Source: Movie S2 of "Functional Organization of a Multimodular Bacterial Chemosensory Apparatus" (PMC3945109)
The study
M. xanthus is a rod-shaped soil bacterium that moves on surfaces without flagella. Its genome encodes eight chemosensory systems and 21 chemoreceptors (MCPs). The authors delete these genes, compare their sequences, and tag each receptor with GFP to ask which receptors belong with which systems.

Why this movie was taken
It is one of three example movies of different receptor-GFP strains used to look at receptor behaviour over time. The cells express DifA, the receptor encoded in the dif operon and predicted to have two transmembrane segments, fused to eGFP at its own chromosomal locus. The single greyscale panel shows GFP fluorescence, so brightness reports DifA-GFP; there is no separate cell outline or membrane marker. Live cells lie on a thin agar pad under a 100x objective; whole cells may move during the movie. The file has 11 frames. The methods give typical intervals of 30 s (20 min movies) or 5 s (3 min movies); which applies here is not stated. No clock or scale bar is visible.

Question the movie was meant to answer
Where is DifA-GFP within the cells, and does its distribution change over time?

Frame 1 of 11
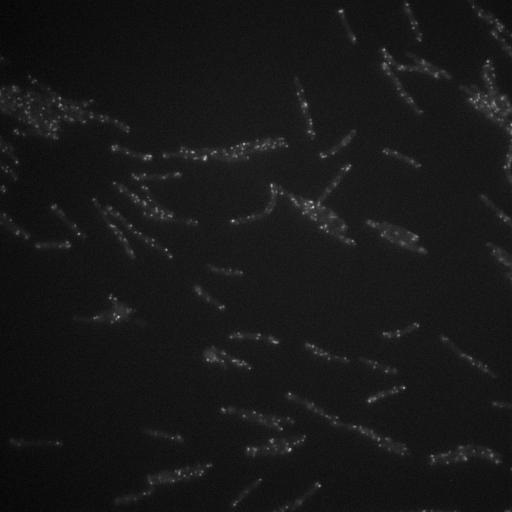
These rod-shaped Myxococcus xanthus cells are carrying DifA, a chemoreceptor of the Dif system, as many small clusters spread along each cell rather than as one large polar array. In other work, DifA acts through the coupling protein DifC and the kinase DifE to promote exopolysaccharide production; this matrix helps cells stick together and supports movement driven by type IV pili, which appear to act upstream of Dif. Chemoreceptors generally pack into arrays with their coupling protein and kinase, so each DifA-GFP focus is probably a small signalling cluster, though partner proteins are not labelled here.

Isolated rods each hold several foci of unequal brightness over a dimmer signal that fills the cell outline. That dim pool could be dispersed receptor in the membrane, as the two predicted transmembrane segments suggest, or clusters out of focus; without a membrane marker this frame cannot separate them. Many rods have a focus at or near one or both poles, but others lie along the body. Cells packed side by side in rafts show the same punctate pattern, so contact with neighbours does not obviously abolish it. The following frames test whether clusters hold their places, move, or exchange receptor, apart from whole-cell gliding.

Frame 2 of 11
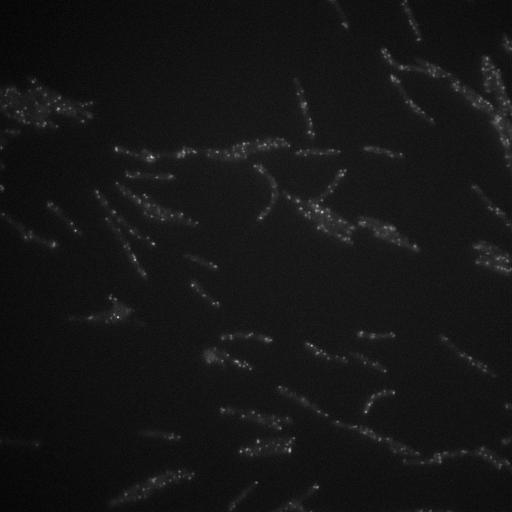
The cells glide along their long axes and carry their DifA clusters with them, so most of the change in this interval comes from motility rather than receptor redistribution. Many isolated rods advance by roughly a quarter to half a body length. Two neighbours slide past each other in opposite directions, and a bent cell threads its front end around its own curve, while rafts on the right lengthen and rearrange.

The best test is the cells that stay put. One isolated rod keeps its bright mid-body focus and its foci near one pole at almost the same places, so at least some clusters hold position between frames, as large receptor assemblies probably would. Gliding cells also remain punctate, without obvious collapse to the front or rear pole. Their individual foci are harder to match, partly because focus shifts.

On agar, *M. xanthus* usually moves a few micrometres per minute, so these displacements fit an interval of about 30 s better than 5 s.

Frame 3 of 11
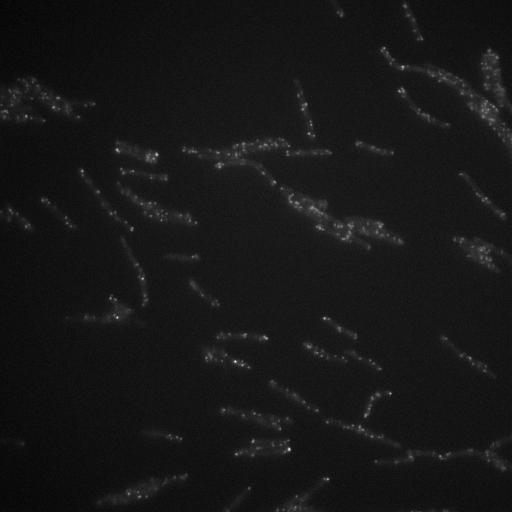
The cells keep gliding and changing partners, while DifA stays in distributed clusters. The two neighbours that were sliding past each other have now separated, still heading in opposite directions. A curved rod slides out along its own bend and comes alongside a neighbouring chain, and two small rafts meet and partly merge. Type IV pili, the gliding machinery or both could drive this; the fluorescence cannot tell them apart.

A gliding rod at upper right now gives a clearer test than before. It advances by less than a body length and bends, yet keeps bright signal at its trailing pole, a dimmer stretch, then a string of mid-body foci. The clusters therefore seem to travel with the cell envelope, at least coarsely, rather than staying fixed to the substrate as gliding-motility focal adhesions do. Two rods that stay put also keep their main foci. Small changes in brightness could be focus or limited cluster movement, so exchange of individual receptors remains untested.

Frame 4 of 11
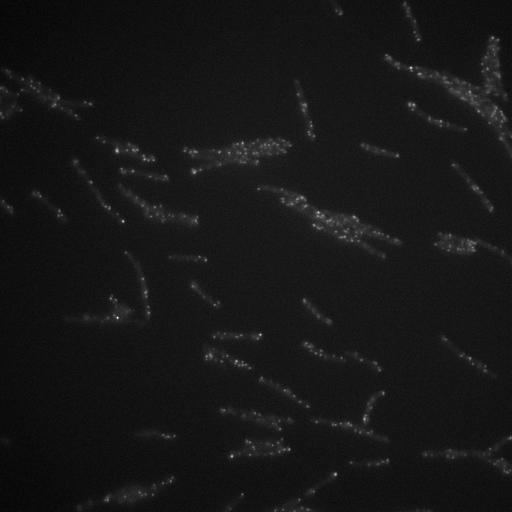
The cells keep exchanging partners, with gliding rods both joining and leaving groups while their DifA stays punctate. The bent cell that bridged the two central rafts slides away from the lower one and settles along the upper one with a bright leading pole. An isolated rod also slots into that upper raft, while at lower right a cell pulls free of its end-to-end chain, and the large raft at the left edge thins as most of its cells leave the field. Pili, exopolysaccharide or direct contact could hold cells together here, but none is labelled.

Below and to the left of the central rafts, an isolated rod that had glided one way for two intervals now shifts back by about a sixth of its length. This may be the start of a reversal, and its brighter pole is still the same one.

The upper-right gliding rod strengthens the earlier reading: it advances again with a tight group of foci at its trailing pole, a dim stretch, then mid-body foci. The stationary rod near the upper raft also keeps its mid-body and near-pole foci almost in place. DifA clusters therefore probably persist over several intervals and drift little along the cell, although individual receptors could still exchange. Entering or leaving a group causes no obvious polar gathering or dispersal.

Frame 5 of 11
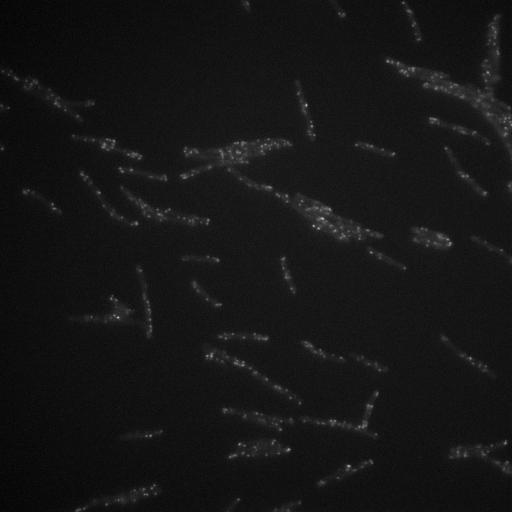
The cells keep breaking and remaking contacts, and a small raft at right moves as a unit: it glides about half a cell length away from the single rod it touched, staying compact while that rod barely moves. Its cells are probably held together by pili, matrix or side-to-side adhesion. A rod detaches from the lower central raft while another reaches out from its opposite end and bridges to the upper raft.

Two isolated rods below the central rafts now travel against their earlier heading. One continues backward by about a third of its length, so it has very likely reversed; a longer one turns back for the first time. In each, the pole with the stronger DifA signal used to trail and now leads. The receptor pattern therefore does not visibly switch poles, unlike polarity proteins such as MglA and MglB, which in other work exchange poles at reversals under Frz control (PMC3441718).

DifA also keeps its pattern in steady gliders. The upper-right rod still trails its polar group of foci, followed by a dim stretch and mid-body foci, and a nearby rod gliding the opposite way carries its mid-body cluster along. The stationary rod by the upper raft keeps similar cluster positions, though its mid-body focus looks sharper, probably from focus. Nothing suggests regulated relocation of DifA on this timescale.

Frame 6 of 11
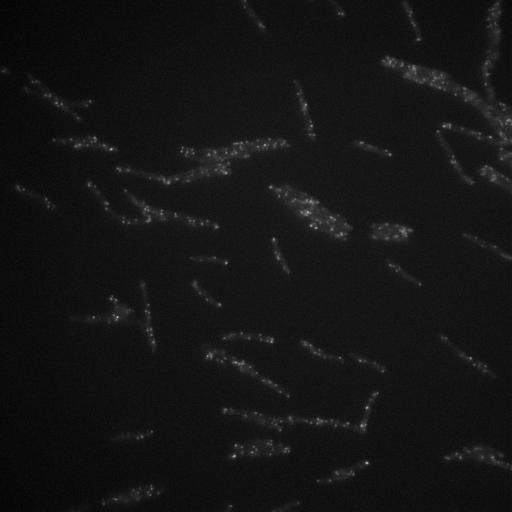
The cells now mostly consolidate into groups while DifA clusters keep their arrangement. The small raft glides on in the same direction, by nearly a cell length, and almost reaches the lower central raft. It stays packed, which strengthens the case for adhesion between its cells, and its trailing end remains studded with bright foci. The bridge between the central rafts breaks, apparently because the bridging rod slides alongside the upper raft's lower arm. The lower raft shortens as its protruding cells shift or leave.

Within that lower raft, a close pair of bright foci on one edge hardly moves while neighbours rearrange, as expected if clusters belong to individual cells that slide past one another. The upper-right rod reaches the large raft with its foci still grouped at the trailing pole, and its oppositely moving neighbour again carries its mid-body cluster. The two rods that turned back continue in their new direction with the brighter pole in front, which makes reversal the likely reading for both. Neither making contact nor reversing brings a visible relocation of DifA; whether the clusters signal is not reported here.

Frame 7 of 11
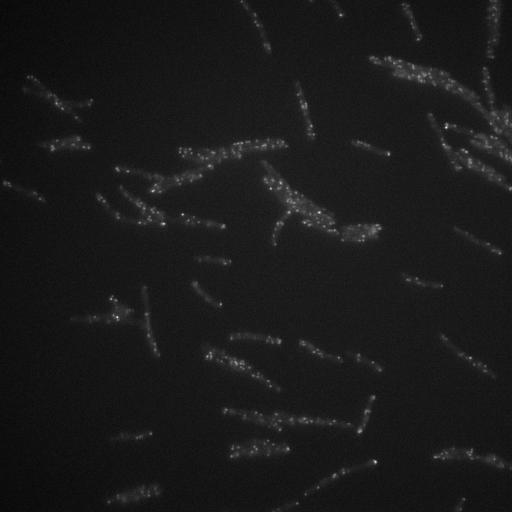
The cells keep building and loosening groups at once, with no matching change in DifA. The small raft glides another half length or more and meets the lower central raft, still packed and studded with foci at its trailing end. It makes contact even though that raft is itself shifting away, and a separate rod bends head-first into the raft's flank. Elsewhere adhesion yields: the lower chain slides along its own axis until its end only just touches the short rod beside it, a cell slides out of the chain left of centre, and near the bottom two overlapping cells stretch into an end-to-end line. Contacts are therefore probably weak enough for motility to break.

The upper-right rod has almost stopped against the large raft, yet keeps signal at its trailing pole, so that pattern does not seem to require ongoing movement. Its neighbour glides on with its mid-body cluster in place. The bright pair I followed in the lower raft can no longer be traced with confidence, so isolated rods remain the better evidence for lasting clusters.

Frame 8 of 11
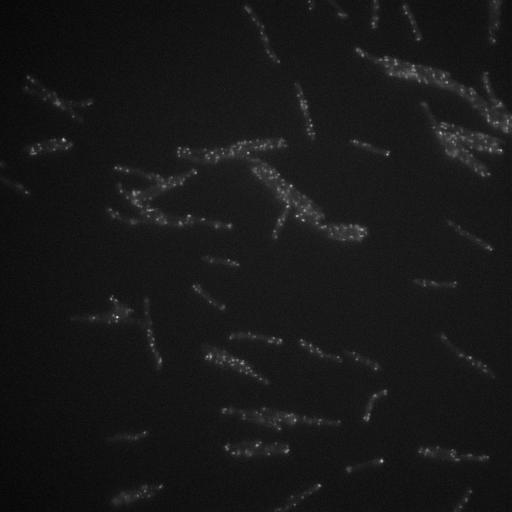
The cells keep trading partners, and collective movement now involves two groups: the lower central raft and the small raft behind it shift the same way by about a third of a cell length, still touching, until the front reaches the upper raft. Adhesion could couple them, or they may simply share a heading. Meanwhile the upper raft's lower arm slides free and joins the chain below it, which has reconnected with the cell that had slid out. Two rafts at far right converge at one end. Near the bottom, the cells that had stretched into an end-to-end line separate, again suggesting that contacts yield to motility.

The short rod at the end of the lower chain backs away from it by about a third of its length, bending as it goes. It had crept toward the chain until now, so this is probably a reversal. Its foci remain at both poles, including the one that was in front.

DifA stays distributed through both joining and parting. A stationary rod beside the upper raft keeps its mid-body and near-pole foci, and another keeps its bright polar focus. Contact and probable reversal therefore still show no sign of redirecting DifA, though receptor exchange within clusters would be invisible here.

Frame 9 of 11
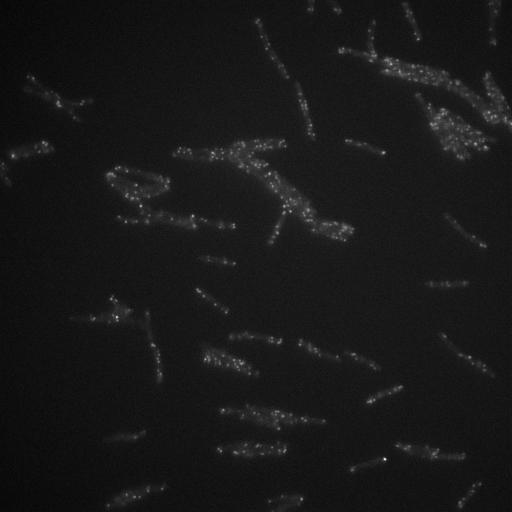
The cells now align side by side as well as touch: the two rafts at right that had met at one end close the gap between them and form a single fan. Side-to-side adhesion probably zips them together, helped by the cells' own motility, though exopolysaccharide and pili remain unseen. The lower central raft advances again with the small raft still touching behind it, and its front now overlaps the upper raft. This third interval of shared movement makes coupling likelier, but a common heading could still explain it. Left of centre, flexible cells bend into a closed loop, while a gliding rod reaches the tip of the stationary rod beside the upper raft.

That stationary rod keeps its mid-body and near-pole foci despite the new contact. A slowly gliding rod keeps its bright trailing-pole focus. The short bent rod straightens and travels another third of its length away from the chain, so its reversal is now well supported; foci remain near both poles, with the former front pole, now trailing, the brighter. DifA clusters therefore appear to tolerate contact, reversal and changes in cell curvature without obvious redistribution.

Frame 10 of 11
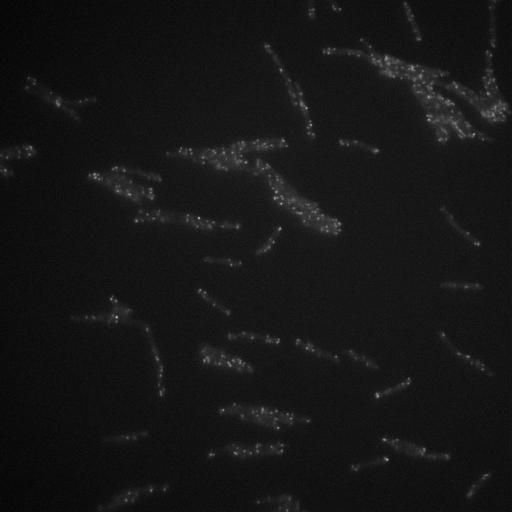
The cells now merge into larger rafts while other contacts let go. The fan at right glides into the large raft above it and its trailing end frays into separate fingers, as though neighbours advance at different rates. The small raft slips alongside the lower central raft, turning their end-to-end contact into one continuous band; adhesion plus shared heading probably explains this better than rigid attachment. The closed loop of bent cells opens and straightens.

The rod that had nosed into the lower raft's flank backs out, away from its earlier heading. That suggests a reversal, which the Frz system controls in other work, though one interval cannot prove it. Its foci remain scattered along the body and at the former front pole.

The gliding rod now overlaps the stationary rod, whose near-pole foci stay put. A stationary rod near the bottom keeps its polar focus, but dimmer, probably from focus or bleaching. DifA still shows no coordinated relocation.

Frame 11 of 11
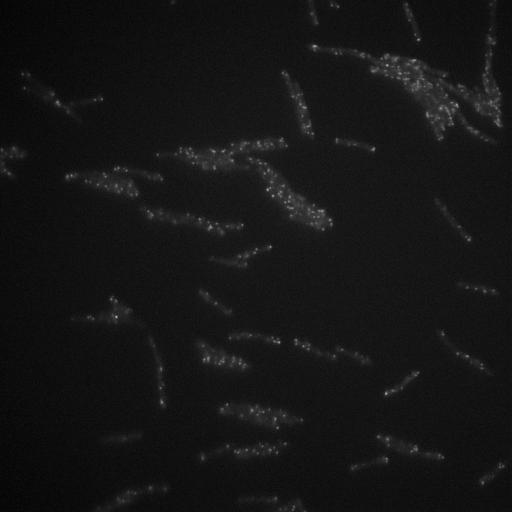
The cells end as they began, rebuilding contacts while DifA stays in scattered clusters. At upper right the fan packs further into the large raft, but one of its trailing cells peels away behind it, so adhesion there is still loose enough for a cell to lag. Left of that raft, the gliding rod slides farther down the flank of the stationary rod, turning an end-to-end contact into a side-by-side pair. The stationary rod's mid-body and near-pole foci can still be picked out where they were. Below centre, two rods close the gap between their ends.

The rod that backed out of the lower raft's flank keeps retreating and meets another rod. This second interval strengthens the case for a reversal, and its bright focus remains at the former front pole, now trailing. The short rod that left the lower chain also glides on in its reversed direction, with its brightest focus still at its trailing pole.

Across the movie, DifA-GFP forms multiple lasting clusters along the body and near the poles, with no coordinated relocation during gliding, contact or several reversals. Isolated rods have dimmed by roughly a tenth, probably through bleaching or focus. Receptor exchange, and whether these clusters signal, remain untested.

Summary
*M. xanthus* cells hold DifA in many small clusters along the rod, probably arrays packed with the coupling protein DifC and kinase DifE. In other work these three form a membrane signalling complex that promotes exopolysaccharide (PMC4671073), which supports adhesion and pilus-driven movement. The interval is unstated; cell speeds fit about 30 s, so 11 frames would span roughly 5 min.

In frames 1–3 many rods glided along their length, passed neighbours and carried their foci with them, while a few stayed still. In frames 4–7 (about 1.5–3 min) contacts broke and re-formed, and a small raft moved as a compact unit until it met a central raft. In frames 8–9 the two advanced together, then fused side to side in frame 10, while rafts at upper right joined into larger groups. Several rods turned back: two isolated rods from frames 4 and 5, a short rod leaving a chain from frame 8, and one backing out of a raft in frames 10–11. DifA stayed punctate throughout, suggesting lasting clusters whose position is not coupled to movement, contact or reversal over minutes.

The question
The movie answers the question partly. DifA-GFP forms several unequal foci per cell, along the body and often at or near the poles, above a dimmer signal (frame 1 onward). The distribution does not visibly change as a pattern. The stationary rod beside the upper raft keeps its mid-body and near-pole foci from frame 1 to 11, even after a neighbour overlaps it, and a second stationary rod at lower right keeps its main foci throughout. A gliding rod keeps its trailing-pole group and mid-body foci through frames 3–6. In the companion movie of another receptor, Mcp7-GFP, a single large focus jumps between one pole, mid-body and the other pole from frame to frame; no such jump is seen for DifA. Small cluster movements cannot be separated from focus changes, and the slight dimming is probably bleaching or focus. Without a membrane marker, membrane insertion is not shown; receptor exchange and changes over a cell cycle remain untested.

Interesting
First, a small raft travelled as a compact unit (frames 3–9). Pili, exopolysaccharide or shared heading could explain this; I am confident of the joint movement, not the cause. Staining the matrix, and comparing rafts in *difA*, *difE* and *pilA* mutants, would test it.

Second, two isolated rods hardly moved from frame 1 to 11, shifting by less than a tenth of their length, while neighbours glided past with similarly punctate DifA. They could be paused, strongly adhering or damaged. The near immobility is clear, the reason unknown. Longer tracking with a viability dye and motility-protein reporters would distinguish these.

Third, at least three rods reversed, and probably a fourth that backed out of a raft, without DifA switching poles. In the two isolated rods the brighter pole went from trailing to leading (frames 3–8); in the short rod and the one leaving the raft a bright focus stayed at the former front pole (frames 8–11). This differs from MglA and MglB, which in other work switch poles at reversal (PMC3441718). Confidence is good for the reversals and moderate for generality, since few cells were followed. Faster imaging of DifA-GFP with a labelled polarity protein such as MglA, including *frz* mutants, would test it.

